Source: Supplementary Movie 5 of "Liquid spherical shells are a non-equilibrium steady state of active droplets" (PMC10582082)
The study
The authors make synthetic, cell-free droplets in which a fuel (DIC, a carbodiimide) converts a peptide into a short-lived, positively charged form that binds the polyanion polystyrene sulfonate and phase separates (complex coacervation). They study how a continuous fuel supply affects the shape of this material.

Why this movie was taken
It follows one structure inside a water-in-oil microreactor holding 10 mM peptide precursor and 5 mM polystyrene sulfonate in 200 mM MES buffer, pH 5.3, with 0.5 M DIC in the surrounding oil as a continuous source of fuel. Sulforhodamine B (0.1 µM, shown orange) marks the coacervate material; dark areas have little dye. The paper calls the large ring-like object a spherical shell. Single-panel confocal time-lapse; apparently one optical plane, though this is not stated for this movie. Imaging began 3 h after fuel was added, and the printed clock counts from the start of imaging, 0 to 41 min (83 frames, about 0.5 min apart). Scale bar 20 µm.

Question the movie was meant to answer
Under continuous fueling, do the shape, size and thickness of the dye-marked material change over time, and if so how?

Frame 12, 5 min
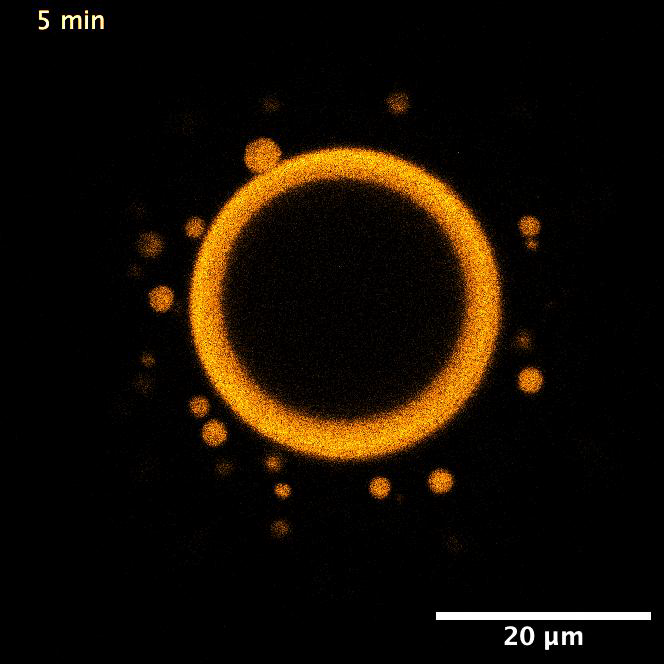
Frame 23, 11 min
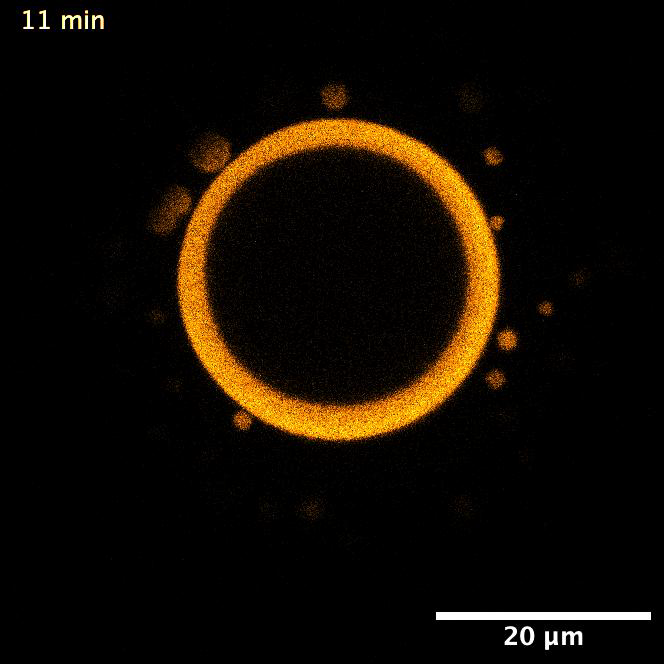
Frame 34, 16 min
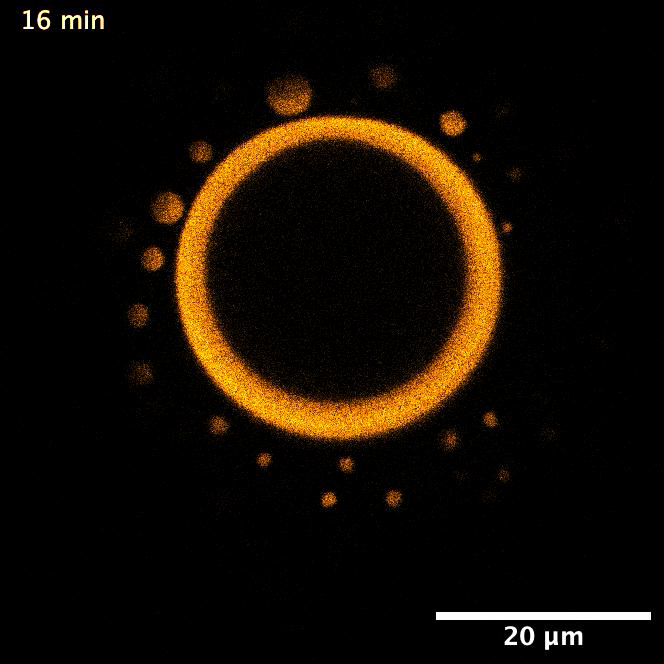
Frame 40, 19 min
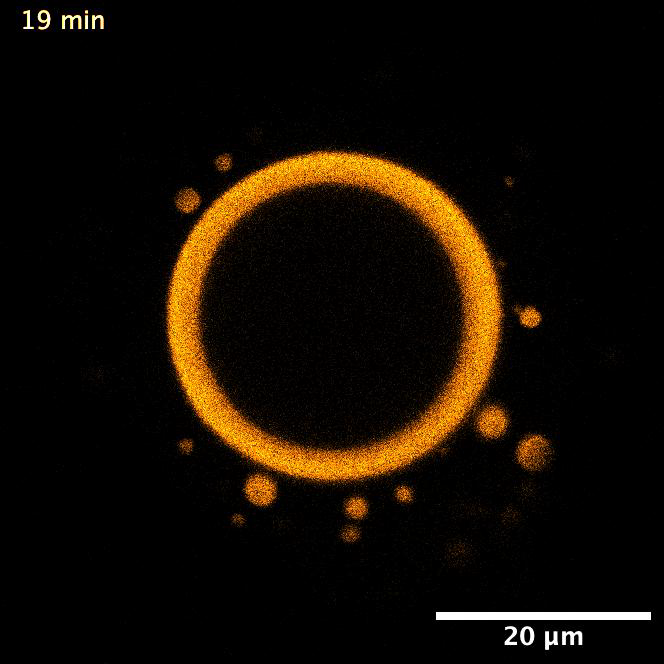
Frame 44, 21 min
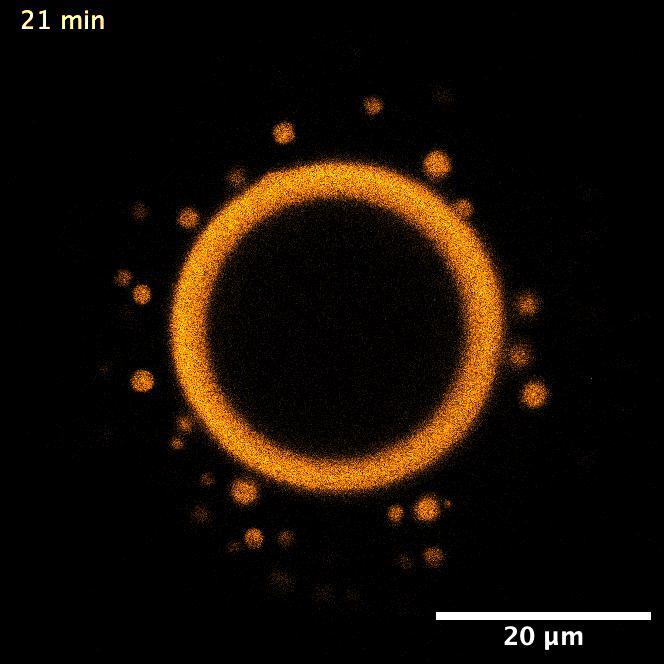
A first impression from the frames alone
Fusion bumps may reveal a hidden merger rate high enough to supply much of the growth. Bumps appear on the wall in several views about 0.5 min apart (for example around 2-3, 8, 17, 21, 23 and 37 min) and are usually gone one view later. Because a bump is seen only while it relaxes, the number caught fixes the product of merger rate and relaxation time, not the merger rate itself. If relaxation takes only a few seconds, several caught bumps would imply many tens of mergers in this plane, and more outside it. If it takes nearly half a minute, few mergers occurred and direct peptide uptake must supply more of the growth. The notes counted visible mergers as too few for the growth, but that holds only for slow relaxation. This is inference from sampling.

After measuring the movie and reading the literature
Brief fusion bumps: mergers may feed the shell
In one movie of one fuel-driven liquid shell, small droplets melt into the wall and leave about 10-12 short-lived bumps that are gone half a minute later, so snapshots miss some mergers; whether the missed mergers supply much of the shell's apparent growth was not, and could not be, tested here.

The shell in Movie 5 is surrounded by droplets about 0.9 um in radius, and some join its outer wall. In 73 unique frames of this one shell I find 8-10 clear fused bumps, 12 with weak cases, against outline noise of 0.03-0.07 um. The observation is confirmed. Ten frames (52-61) are exact copies of 41-50, so bumps there are repeats and the clock may overstate the span by about 5 min.

What would decide the interpretation is missing: fast imaging of a bump, a z-stack over time, and a shell without neighbours. The share of growth due to mergers is therefore untested.

The reader's logic is sound: the count fixes merger rate times visible time. The movie narrows the visible time somewhat. Of the 12 bumps, 6 are a clean test (tall, no refocus before the next frame), and 6 of 6 fell to 0.04-0.10 um. Assuming exponential levelling and no large turn of the wall, a bump is visible for at most about 14-20 s, which disfavours the slow branch. The radius grew from 14.05 to about 16.1 um. Mergers would supply all the sphere-equivalent gain at a visible time of 3.5-7 s, 40-60% at 10 s and 27-40% at 15 s, with about two-fold counting error.

Other movies help only partly. Fused shapes are clear in 2 of 5. Movie 1 suggests levelling in about 3 s for larger droplets, but carrying that over predicts four times too much growth. In Movie 6, bumps one minute and 34 degrees apart could be one lasting bump. Movie 4's lone droplet does not grow, but it is not a shell.

Several measurements go against a large merger supply. The droplet pool, 280-670 um3, does not shrink overall, so it would need refilling 3-7 times; fusion would then be a route for newly fuelled material. Brownian arrival with perfect sticking is 6-14 per minute, at or below the roughly 14 needed. The gain may not be all volume: the shell is a half dome on the floor, the plane was refocused, dye signal falls, and the paper finds constant total coacervate.

The paper reports early growth by fusion; in the parts I opened it does not count fusion with the shell. I did not open the image of Fig. 4. The nearest paper opened, PMC9400878, already shows fusion as the main growth route for such droplets.

Verdict: real bumps in one shell, slow levelling disfavoured, share of growth unresolved. At least a quarter from mergers: about 0.5.

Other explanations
1. Slow levelling, few mergers, direct uptake dominates. Against: 6 of 6 clean bumps gone after one interval. For: Movie 6 f45-46 could be one lasting bump, though it is also compatible with two (60 s apart, sizes and positions differ); at 15-20 s uptake would still supply most. Likelihood that mergers supply under a quarter of a real gain: 0.3.
2. The growth is not all true volume: the shell is a half dome wetted on the floor (Supp. Fig. 5f), and one drifting plane may show spreading or a lower section. For: refocus steps, falling dye signal, constant total coacervate volume in the paper, and Movie 6, where radius rises 9.1 to 12.5 um as dye signal falls 218 to 115 while, by the paper's account, the droplet wets the floor. Against: radius rises at matched wall width. Likelihood that it explains a substantial part: 0.4; it can hold together with mergers.
3. Bumps are droplets overlapping the wall from above or below the plane. Against: brightness like the wall, broad base, no dark neck in most (by eye). Likelihood under 0.1 for the set.
4. Repeated frames make the bumps. True for those in frames 52-61 only.

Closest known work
PMC9400878 (opened by keyword), nearest: same laboratory and peptide type, droplets tracked inside microfluidic droplets. Growth is primarily by fusion, with step-like volume tracks and no convection; time spent non-spherical after fusion lengthens at higher fuel. Differs: homogeneous droplets, batch fuel, no shell. 
PMC8217494 (opened by keyword): separates smooth fuel-driven growth from coalescence steps; uptake can dominate. Differs: other chemistry, no shell. 
PMC10582082 (source, opened): early fusion into one droplet. 
PMC8613291: listing only, not opened. 
Left as new: fusion of satellite droplets with the wall of one shell about 3 h into continuous fueling, with a bound on how long bumps last. My search was short and cannot show that this is unpublished.

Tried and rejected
Counting all 83 frames (ten are copies). Counting every protrusion as a merger (several only touch). Weak residuals in frames 20, 44, 45, 51, 77, 78, 83 (0.34-0.54 um, blurred edge) were not counted. Using all 12 bumps for the relaxation bound: narrowed to 6, since two precede a refocus and the rest start low. Linking bumps in neighbouring frames 7-8 and 36-37 (74-180 deg apart): taken as different, not proved. Transferring Movie 1 levelling by size: over-predicts growth. Small-droplet volumes in Movies 3, 4 and 6: projection, cropping and scale-bar artefacts. In Movie 3 the large droplet gained little after the first minutes (R 3.63 at f13, 3.66-3.78 later) as neighbours thinned: compatible with either route.

